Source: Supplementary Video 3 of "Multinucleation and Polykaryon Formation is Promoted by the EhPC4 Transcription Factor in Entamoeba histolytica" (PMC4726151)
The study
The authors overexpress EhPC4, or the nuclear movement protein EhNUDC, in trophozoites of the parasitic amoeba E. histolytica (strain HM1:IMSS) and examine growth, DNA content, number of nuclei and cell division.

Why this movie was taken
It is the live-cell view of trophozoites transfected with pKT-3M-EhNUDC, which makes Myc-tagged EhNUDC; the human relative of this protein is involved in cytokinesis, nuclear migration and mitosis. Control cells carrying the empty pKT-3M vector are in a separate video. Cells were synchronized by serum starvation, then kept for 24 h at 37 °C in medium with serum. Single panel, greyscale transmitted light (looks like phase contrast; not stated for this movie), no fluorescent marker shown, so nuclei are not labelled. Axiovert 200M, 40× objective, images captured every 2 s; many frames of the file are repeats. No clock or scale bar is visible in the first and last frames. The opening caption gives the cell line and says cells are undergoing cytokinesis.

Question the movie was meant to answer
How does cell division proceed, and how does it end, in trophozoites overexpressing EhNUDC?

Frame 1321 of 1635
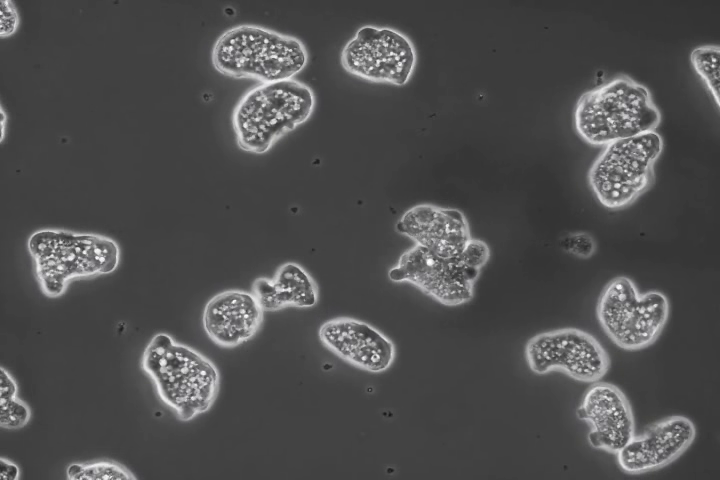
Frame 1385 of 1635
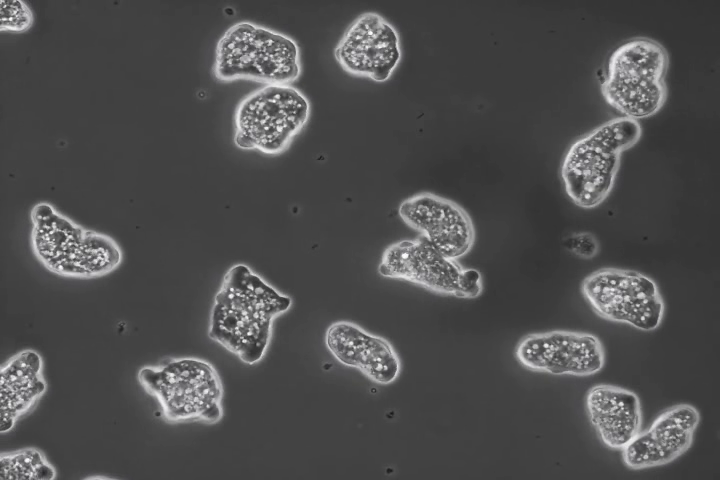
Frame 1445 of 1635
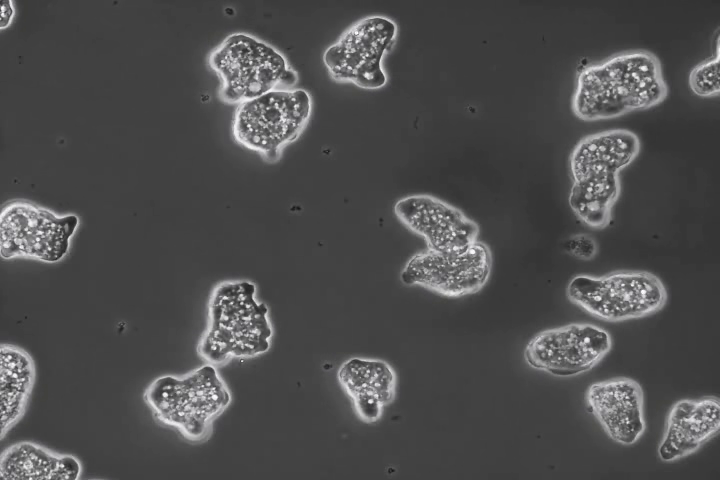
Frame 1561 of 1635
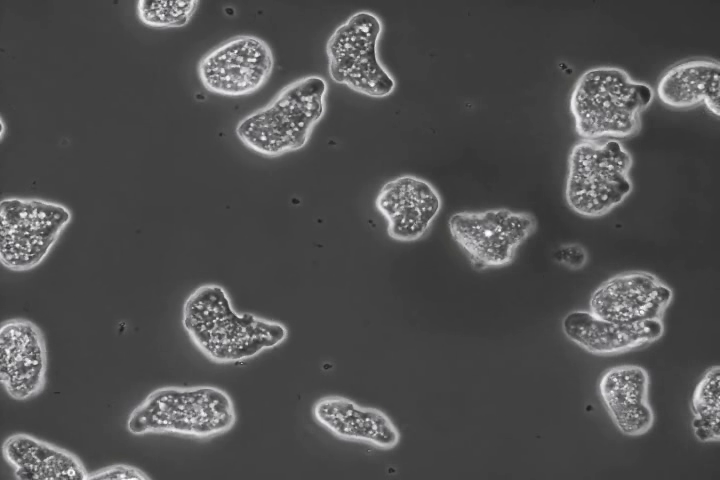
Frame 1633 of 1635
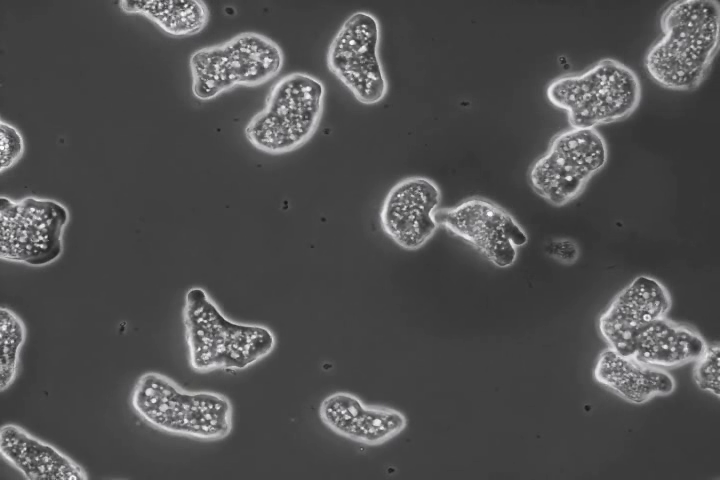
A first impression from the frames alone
Two sister cells very probably fuse back into one after their bridge was completely cut. The frames show two complete cells with open medium between them at 1306, a narrow contact at 1321, one body with a waist at 1353, and a single compact many-cornered body at 1385. No second outline reappears by 1633. The notes place boundary loss between consecutive captured images (1348-1351) and report that the fused area matches the sum of the partners and is close to the original cell. Earlier work cited in the notes describes halves fusing before the bridge was cut. Here the thread was gone by 865, and the cells stayed apart for about 2.7 min at the stated 2 s per image. I infer a route to multinucleate or polyploid cells that begins after abscission, so counting severed bridges as successful divisions would miss it. One cell cannot link this to EhNUDC.

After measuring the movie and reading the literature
Separated sister amoebae meet and apparently fuse again
In this film one dividing Entamoeba visibly snaps its connecting thread, its two daughters stay apart for about two and a half minutes, then touch and become one body, although the paper says no cell fusion was seen; whether an invisible thread remained, and whether their contents mixed, is untested.

An Entamoeba divides by pulling itself into halves joined by a thread that must snap. In the one division traced in this EhNUDC film (1 of 1), the thread snaps, the daughters part, and later they become one body. Two limits come first: without dyes, mixing of contents and nuclear number cannot be tested, and a thread finer than the optics resolve cannot be excluded.

The cut looks real. The bridge is continuous at 853, pinched at 859 and absent at 865, with both cells recoiled. A free stub on the left daughter swings and is resorbed by about 931. The gap signal falls from a 22-56 level deficit to 1-2. A second detector agreed at 895 and 925 but was swamped by halos elsewhere.

The smaller daughter then sits in a cluster of four cells. I followed it by eye; automatic tracking failed. Contact resumes at 1315, about 150 s after the cut, through a broad lobe. Both borders stay complete for five images; at 1351 the wall is gone and granules span the junction. The body stays single to the end. Its area, mostly 5850-6070 px, is close to the partners' sum of 6020-6227 px. A junction-brightness measure agrees, but it also read low twice for a contact that did not fuse, so it is only supportive. Neither of two long non-sister contacts merged. There is no splice.

The EhPC4 film has one pair that also rejoined after an open gap. It is a weak repeat, because its thread vanished for about 24 s and then returned. In the vector film the one pair separated and never re-met, so there is no test of fusion in control cells.

The source paper denies fusion in both lines. Its Fig 4I appears to show this event, with thin straight lines marked as the bridge that the movie does not show. The supplement adds only video legends on this point. The nearest paper saw halves fuse in 8 of 40 divisions when the bridge was never cut; another saw fusion in encysting E. invadens and none in E. histolytica. What remains new is rejoining after a visible cut.

I put post-cut sister fusion at about 62% and a hidden thread at about 27%. Cause, frequency, sister preference and any role in multinucleation are untested.

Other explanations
1) A persisting invisible thread later drew the halves together, i.e. ordinary failed cytokinesis, as the authors draw it: about 27%. For: in the EhPC4 film a thread is lost for about 24 s and returns; halo-swamped detector leaves late gap frames unsettled. Against: recoil and freely swinging stub, no residual at 895-1051 in a check, re-contact by a lobe with an intact double border.
2) Tight overlap without fusion: about 6%. For: single focal plane; the wall metric also read low for a non-fusing contact. Against: that contact keeps a visible border, whereas here the border vanishes, granules span it, and no re-separation follows.
3) The smaller partner is not the sister: about 4%. For: four-cell cluster, failed automatic tracking. Against: visible borders throughout at 6-12 frame steps. It would then be non-sister fusion.
4) Engulfment: about 1%; no vacuole or internal rim.
5) Splice or repeated frames: excluded.

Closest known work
Nearest, passages read: PMC2659751. E. histolytica, 40 filmed divisions; in 8 the bridge grew long and thin, was 'not finally severed', contracted, and the halves fused. Same species, same outcome; left as new is only that here the bridge is visibly cut and rejoining follows about 150 s of separation.
PMC6079502, passages read: separate trophozoites fuse in encysting E. invadens; time-lapse of E. histolytica 'did not show the presence of cell fusion'. Same process; different species and setting, no sister lineage.
PMC4726151, source, opened: pictures rejoining as an uncut bridge and denies fusion.
PMC9198077 and PMC5735089, abstracts only: vegetative fusion in Cochliopodium; failed final abscission in detached Dictyostelium. Neither is re-fusion of separated sisters.
The 8 searches found no report of E. histolytica sisters fusing after a completed cut; non-open literature was not reachable.

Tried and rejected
Automatic watershed tracking lost the smaller daughter. The first segmentation merged neighbours and was replaced. One area script crashed on a missing frame. Line-based thread detector: halo-limited, usable at only two post-cut times in the main film and uninformative in the EhPC4 film. Junction metric: supportive only, two low readings in a non-fusing contact. The vector film as a negative control for fusion: rejected, because the sisters never re-met. Sister-specific fusion and a link to EhNUDC: not tested. Splice artefact: excluded. Searches without a match: checks.

